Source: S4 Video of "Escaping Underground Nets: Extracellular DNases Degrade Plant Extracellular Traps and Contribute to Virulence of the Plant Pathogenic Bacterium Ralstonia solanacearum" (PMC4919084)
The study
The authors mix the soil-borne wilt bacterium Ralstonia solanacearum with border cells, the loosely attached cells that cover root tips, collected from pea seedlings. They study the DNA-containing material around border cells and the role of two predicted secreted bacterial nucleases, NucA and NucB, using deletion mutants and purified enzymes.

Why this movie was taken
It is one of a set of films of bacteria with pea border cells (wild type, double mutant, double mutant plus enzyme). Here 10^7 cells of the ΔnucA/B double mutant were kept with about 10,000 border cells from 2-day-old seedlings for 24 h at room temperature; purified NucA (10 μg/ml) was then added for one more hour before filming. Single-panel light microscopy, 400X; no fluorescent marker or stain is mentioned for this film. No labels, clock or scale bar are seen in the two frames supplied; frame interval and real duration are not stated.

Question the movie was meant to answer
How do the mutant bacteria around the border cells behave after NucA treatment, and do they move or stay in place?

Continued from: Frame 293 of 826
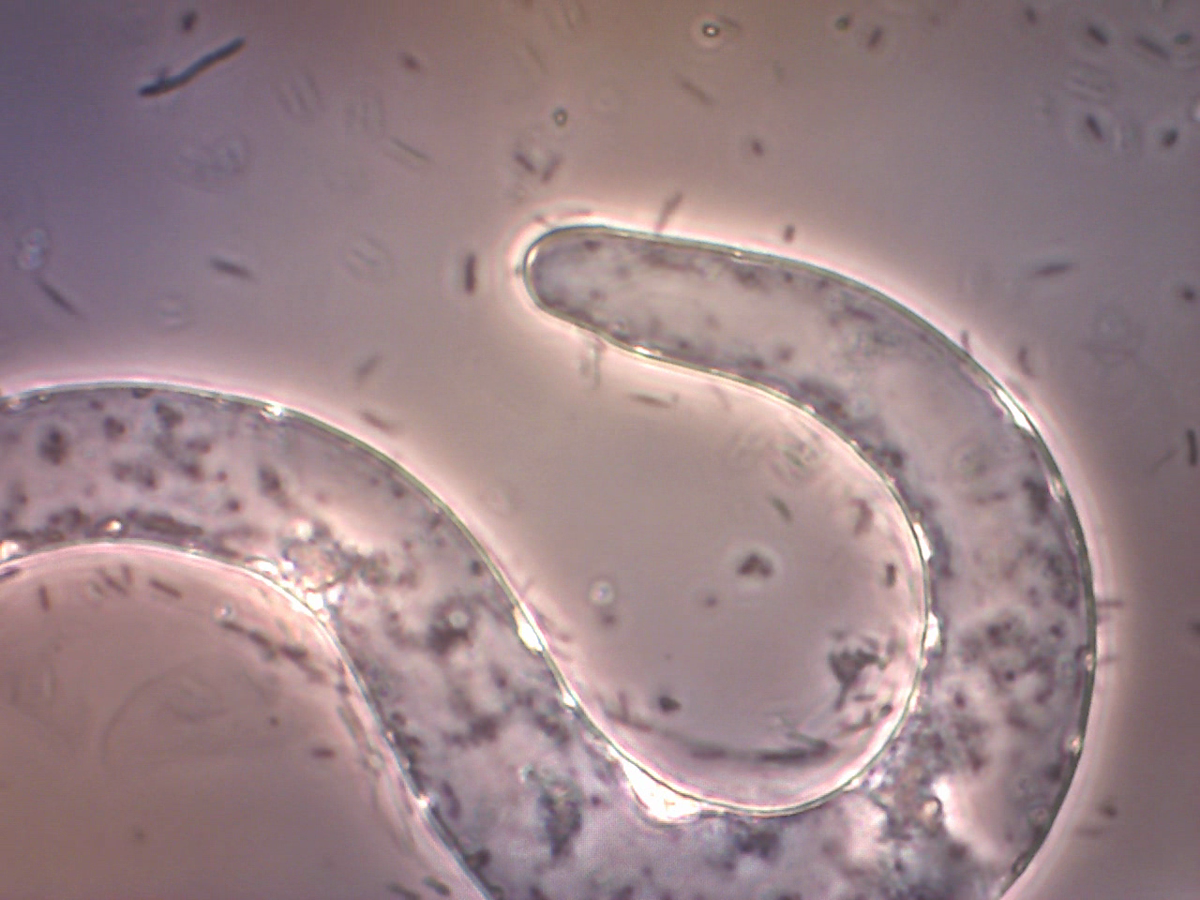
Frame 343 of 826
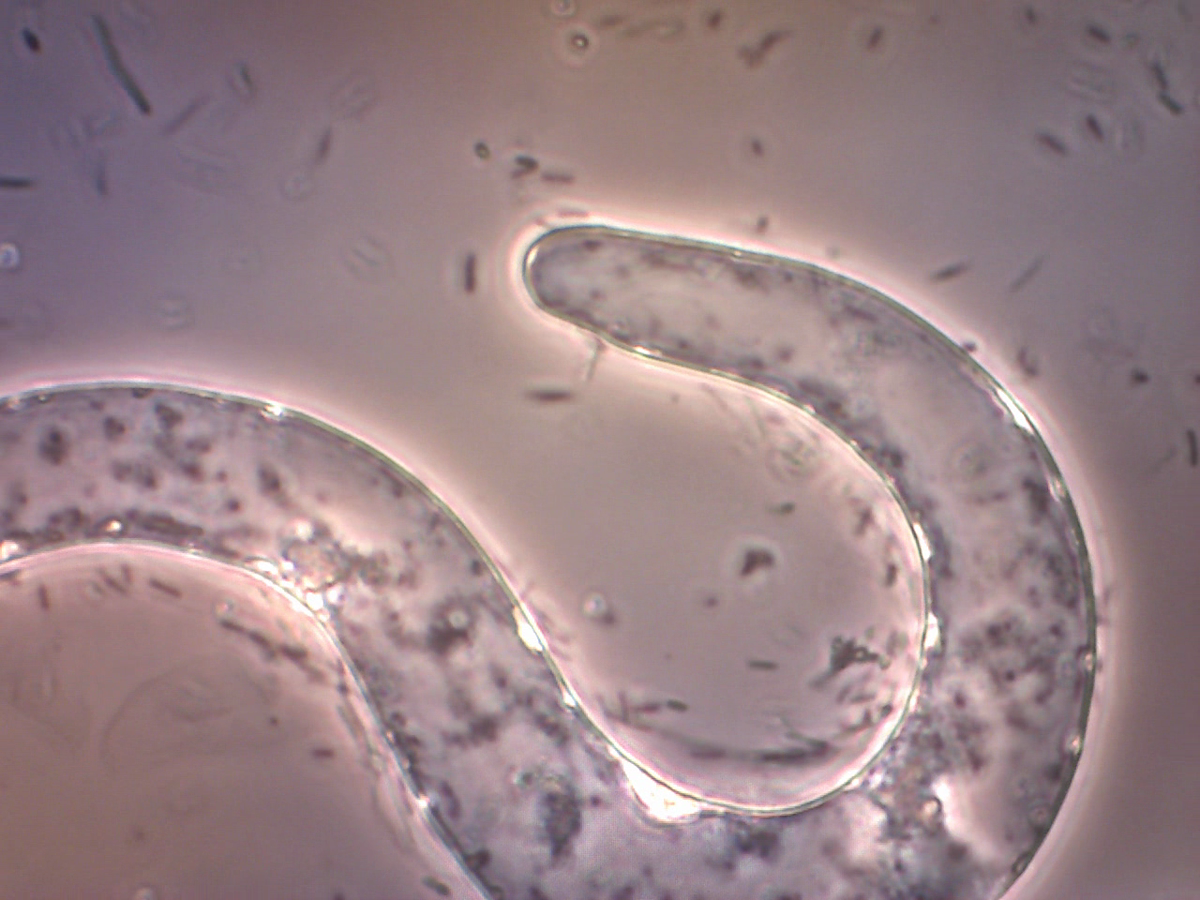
The current carries loose material past the border cell while the bend stays sheltered. Outside the tip, the long filament keeps drifting and turns slowly in one sense, as a passive body would in shear, though its own flagella could contribute. Two round particles travel the same general way, and the one nearer the border cell covers less distance, as expected if the wall slows nearby fluid. Inside the bend, the compact body turns and changes outline without travelling, so it is either out of the current or loosely attached.

Above the inner wall opposite the clump, what looks at first like one bacterium switching between compact and elongated profiles is a pair. The two rods make a V, part by less than a cell length, overlap as a thick body and end up end to end, all without leaving the spot. At least one is probably tethered near a pole, with the other loosely linked to it. The clump puts out branches and gathers again at its site, with no clear loss, while separate rods appear and vanish nearby in mixed directions. Free swimmers and flexibly held *Ralstonia* thus still coexist after NucA, and some held cells clearly pivot.

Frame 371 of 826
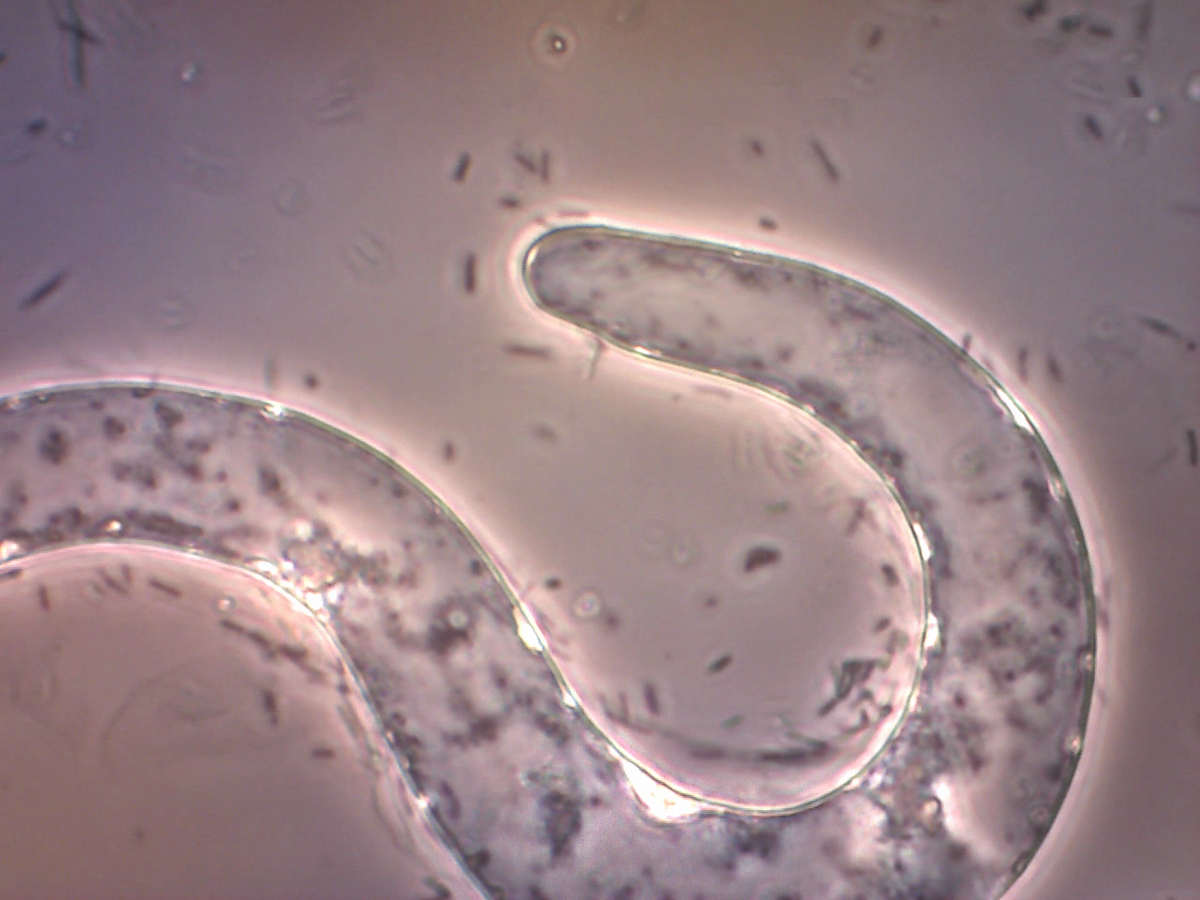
Two *Ralstonia* cells come away from held groups here, one of them clearly. At the wall opposite the clump, the pair lies end to end until the outer rod parts and moves off above the dark band, while the remaining rod swings upright on the same spot, probably pivoting on an attachment near one pole. Its partner was therefore only weakly held.

The second case starts at the clump. A rod appears just above its top and can then be followed to the middle of the bend, covering about four cell lengths in some twenty frames. It may be a member leaving slowly, but a faint, defocused rod lies beside the clump just before, so it could also be a visitor, and the clump shows no clear loss. The clump pushes an arm into the fluid, gathers, then opens again at the same site, so its flexible links still hold most members.

Outside the tip, the filament and a round particle keep drifting the same way, while rods nearby appear and vanish in mixed directions. The compact central body turns from solid to ring-like without leaving, which favours a loose tether or sheltered fluid.

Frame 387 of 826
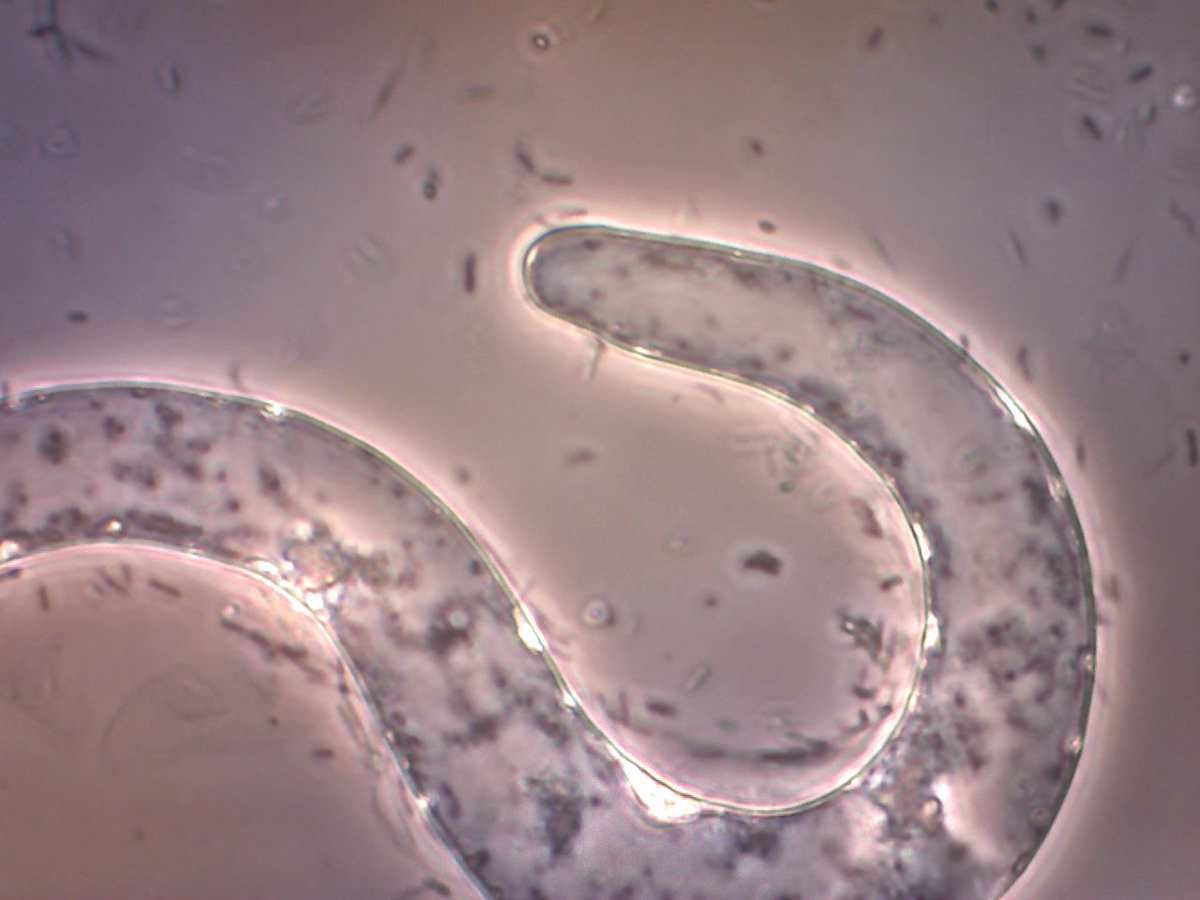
The held *Ralstonia* make another full cycle of stretch and recoil without a visible release. The clump bunches beside the inner wall, pushes an arm toward the middle of the bend, then draws it back into a small knot at the same site. Retained cells are probably still pulling on elastic links that NucA has not cut. The rods on the wall just above it turn from crossed to outstretched to folded close to the wall, consistent with pivoting on a local attachment.

A rod in the open part of the bend comes from beside the opposite wall, hovers for several views and then moves up toward the mouth. It is a slow visitor and did not come from the clump.

Outside, the long filament keeps sliding away and is leaving the view. Single rods pass across its visible end and briefly give it a branched outline, but it is smooth and unbranched before and after each crossing, so it still looks like one elongated cell or an unbroken chain. Other single rods there continue to come and go, while those beside and beneath the tip stay fixed.

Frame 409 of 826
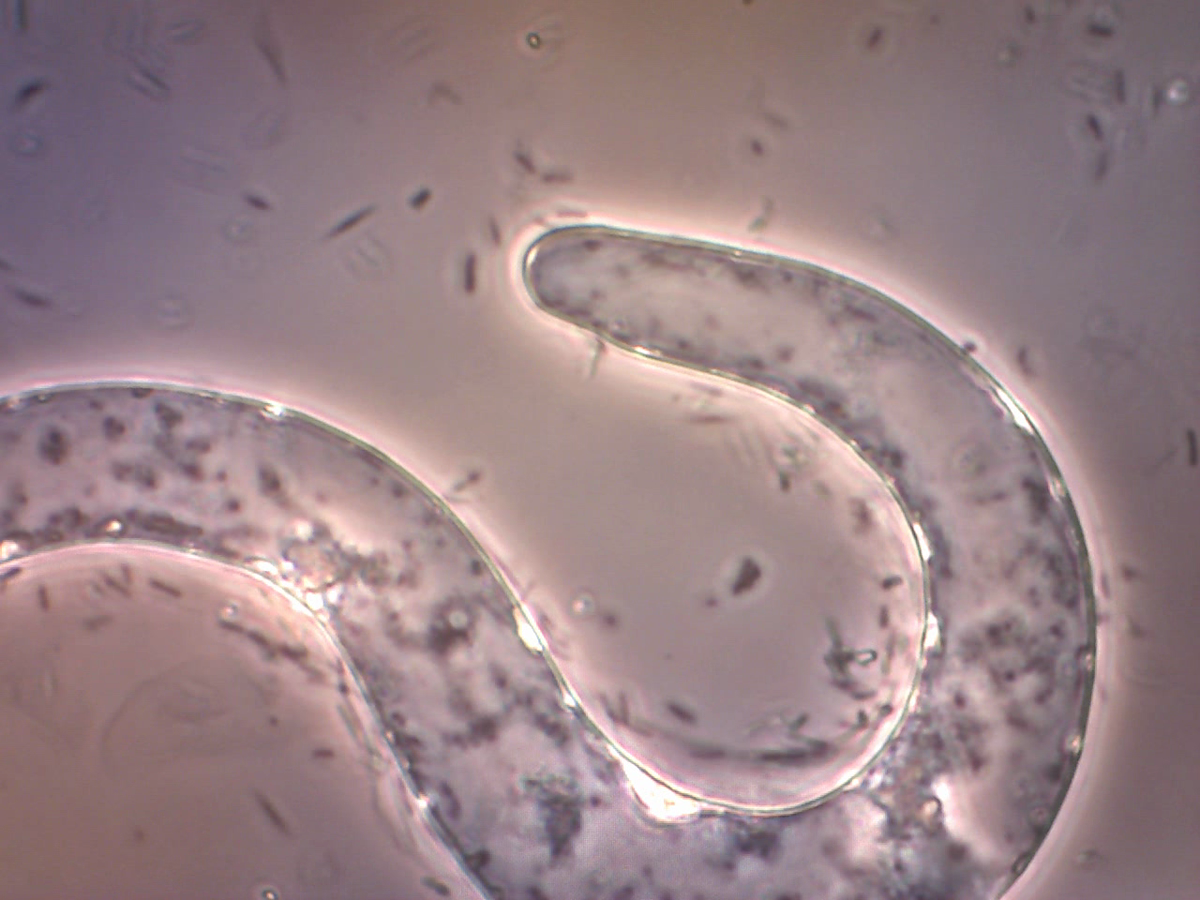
A free *Ralstonia* swims steadily into the bend while the retained cells near it keep turning on their attachments. A single rod enters at the mouth and moves deeper in near-equal steps, its long axis roughly along its path, until it lies beneath the upper arm. The central body and small particles nearby only wobble or stay put, the drift seen earlier ran the other way, and this rod moves more than ten times faster than that drift, so flagellar swimming explains it better than current. It also shows that fluid around this wall is open enough for a cell to cross.

The clump raises an arm, bunches up, reaches obliquely into the fluid and ends with an upright arm and a small loop beside the wall. Its base stays put and no member is seen to leave, so the elastic hold persists. A rod in the lower bend alternates between nearly flat and steep, probably tethered near one pole.

The long filament outside has almost drifted out of view, with only its trailing end left.

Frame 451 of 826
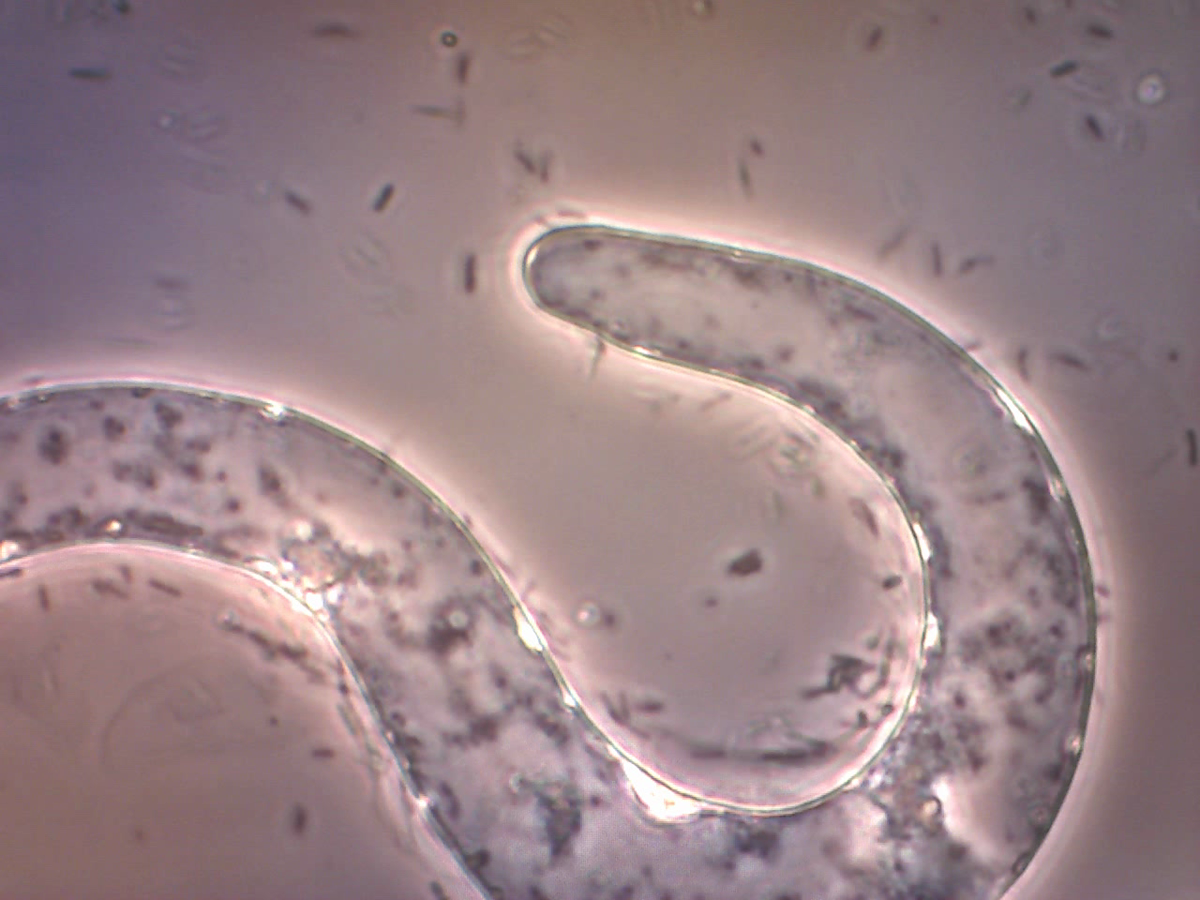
Some *Ralstonia* in the open medium are free but not actively swimming. One short rod outside the border cell's tip slides slowly the same way as two round particles and at about the same speed, little more than one cell length in the whole interval. It turns over constantly as it goes, flat, steep and end-on in successive views, as a rod tumbled by Brownian motion in a slow current would. Being untethered after NucA therefore does not by itself show motility, although other rods still appear and vanish between views, including some that cross the deep part of the bend, and are more likely swimmers.

The held cells keep their places. The clump lifts an arm, curls into a knot with rings, then stretches obliquely along the bend from the same base, with no traceable loss. The rod in the lower bend shifts slightly toward the wall, then alternates between flat and steep, which still fits a loose tether. The compact central body turns without drifting, so fluid there remains sheltered or the body is loosely held.

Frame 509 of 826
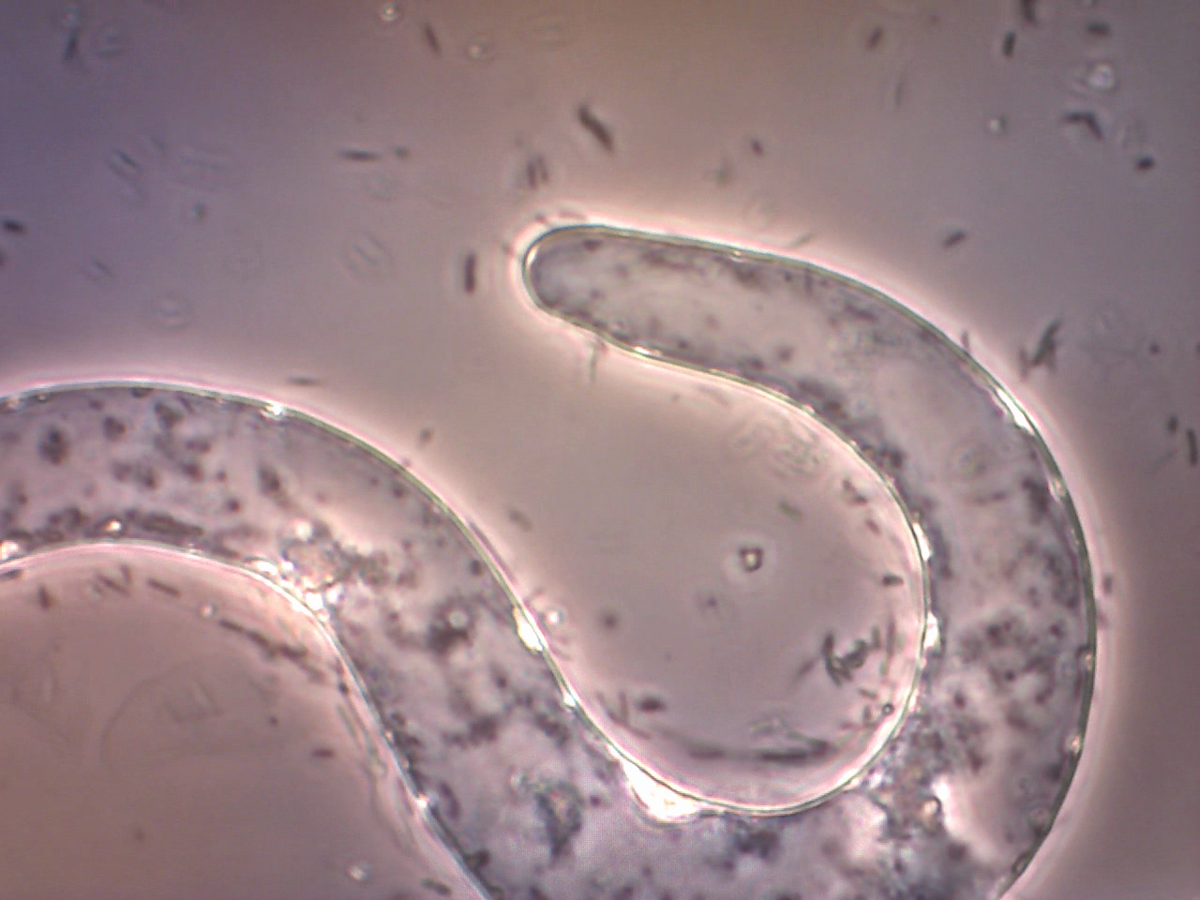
The round particle inside the bend wanders more than it flows, so the fluid there is nearly still. It creeps up to the opposite wall in the same direction as two particles drifting outside, but its path since the start spreads like a random walk and its net drift is several times slower than theirs. The central body meanwhile flips between solid and ring-like profiles yet strays by only a fraction of a cell length. A loose body would have wandered off by Brownian motion alone, so it is probably tethered rather than simply sheltered, as I had allowed. Small dark bodies near the moving particle stay put.

Free *Ralstonia* continue to visit. Several rods appear at the mouth and middle of the bend, then scatter in mixed directions. One rod settles flat against the inner wall of the upper arm and keeps its place for about twenty frames, with a second rod set against it in an L, before slipping toward the wall and fading. It probably made a temporary contact.

The clump knots, opens into branches, knots again and splays from the same base. A faint rod lies beside it at the end, but no release can be traced. The lower-bend rod again stands upright, then flattens, still pivoting on its attachment.

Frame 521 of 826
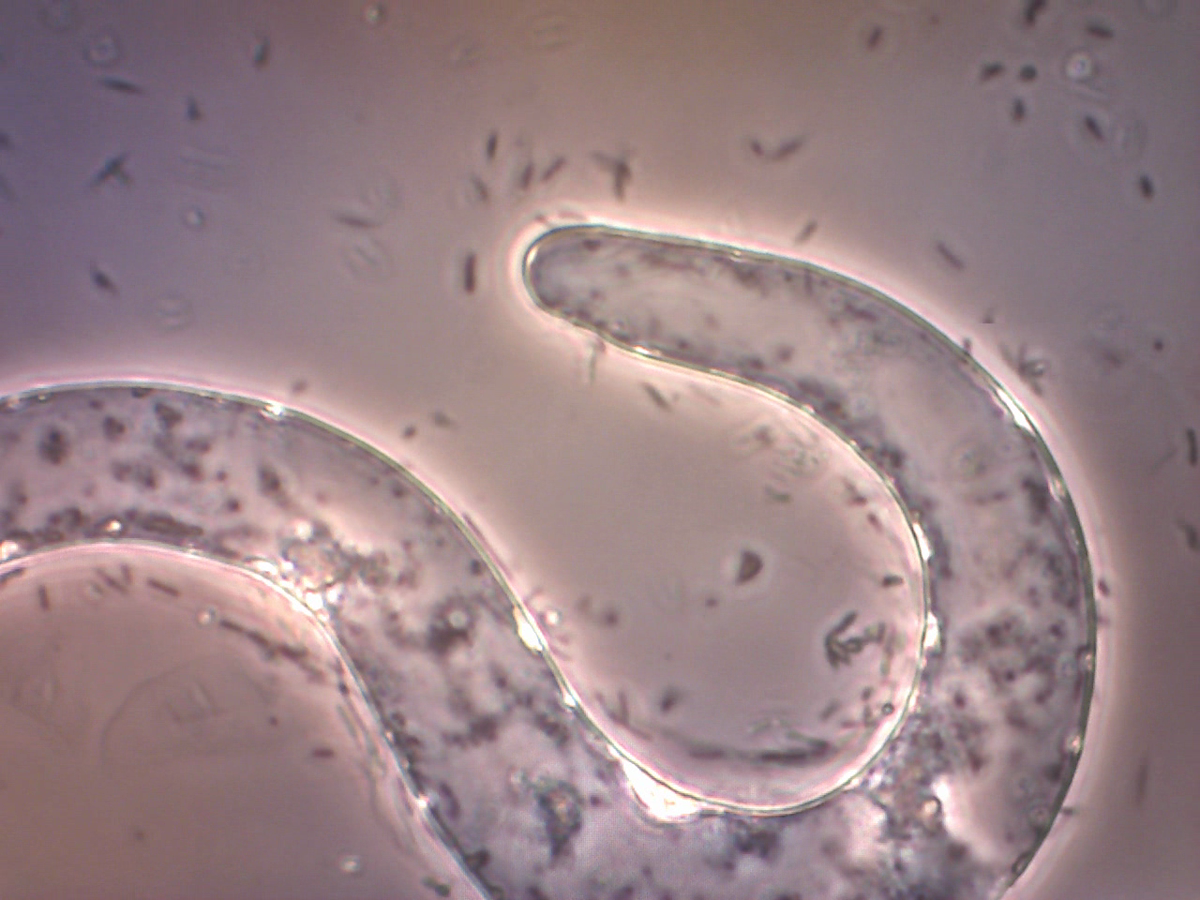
Two free *Ralstonia* swim across the bend, more clearly tracked than before, and one stops at the border cell's wall. The first appears in mid-bend and advances in steady steps toward the upper arm, its long axis along its path, then hardly moves over the last views once beside the inner wall. It may have begun to attach there, or only paused. A second rod rises from the lower bend the same general way. Both roughly share the current's direction, but outpace the drifting round particles severalfold, so flagella are the better explanation. A third rod near the first one's path stays put and changes angle, probably tethered or jiggling.

Outside the outer wall, a small group of joined rods rearranges into a ring-like figure and fades from focus without being carried away, so it may be held there.

The clump extends an arm and curls back on the same base, and the central body again turns in place: NucA-treated cells remain partly mobile, partly held.

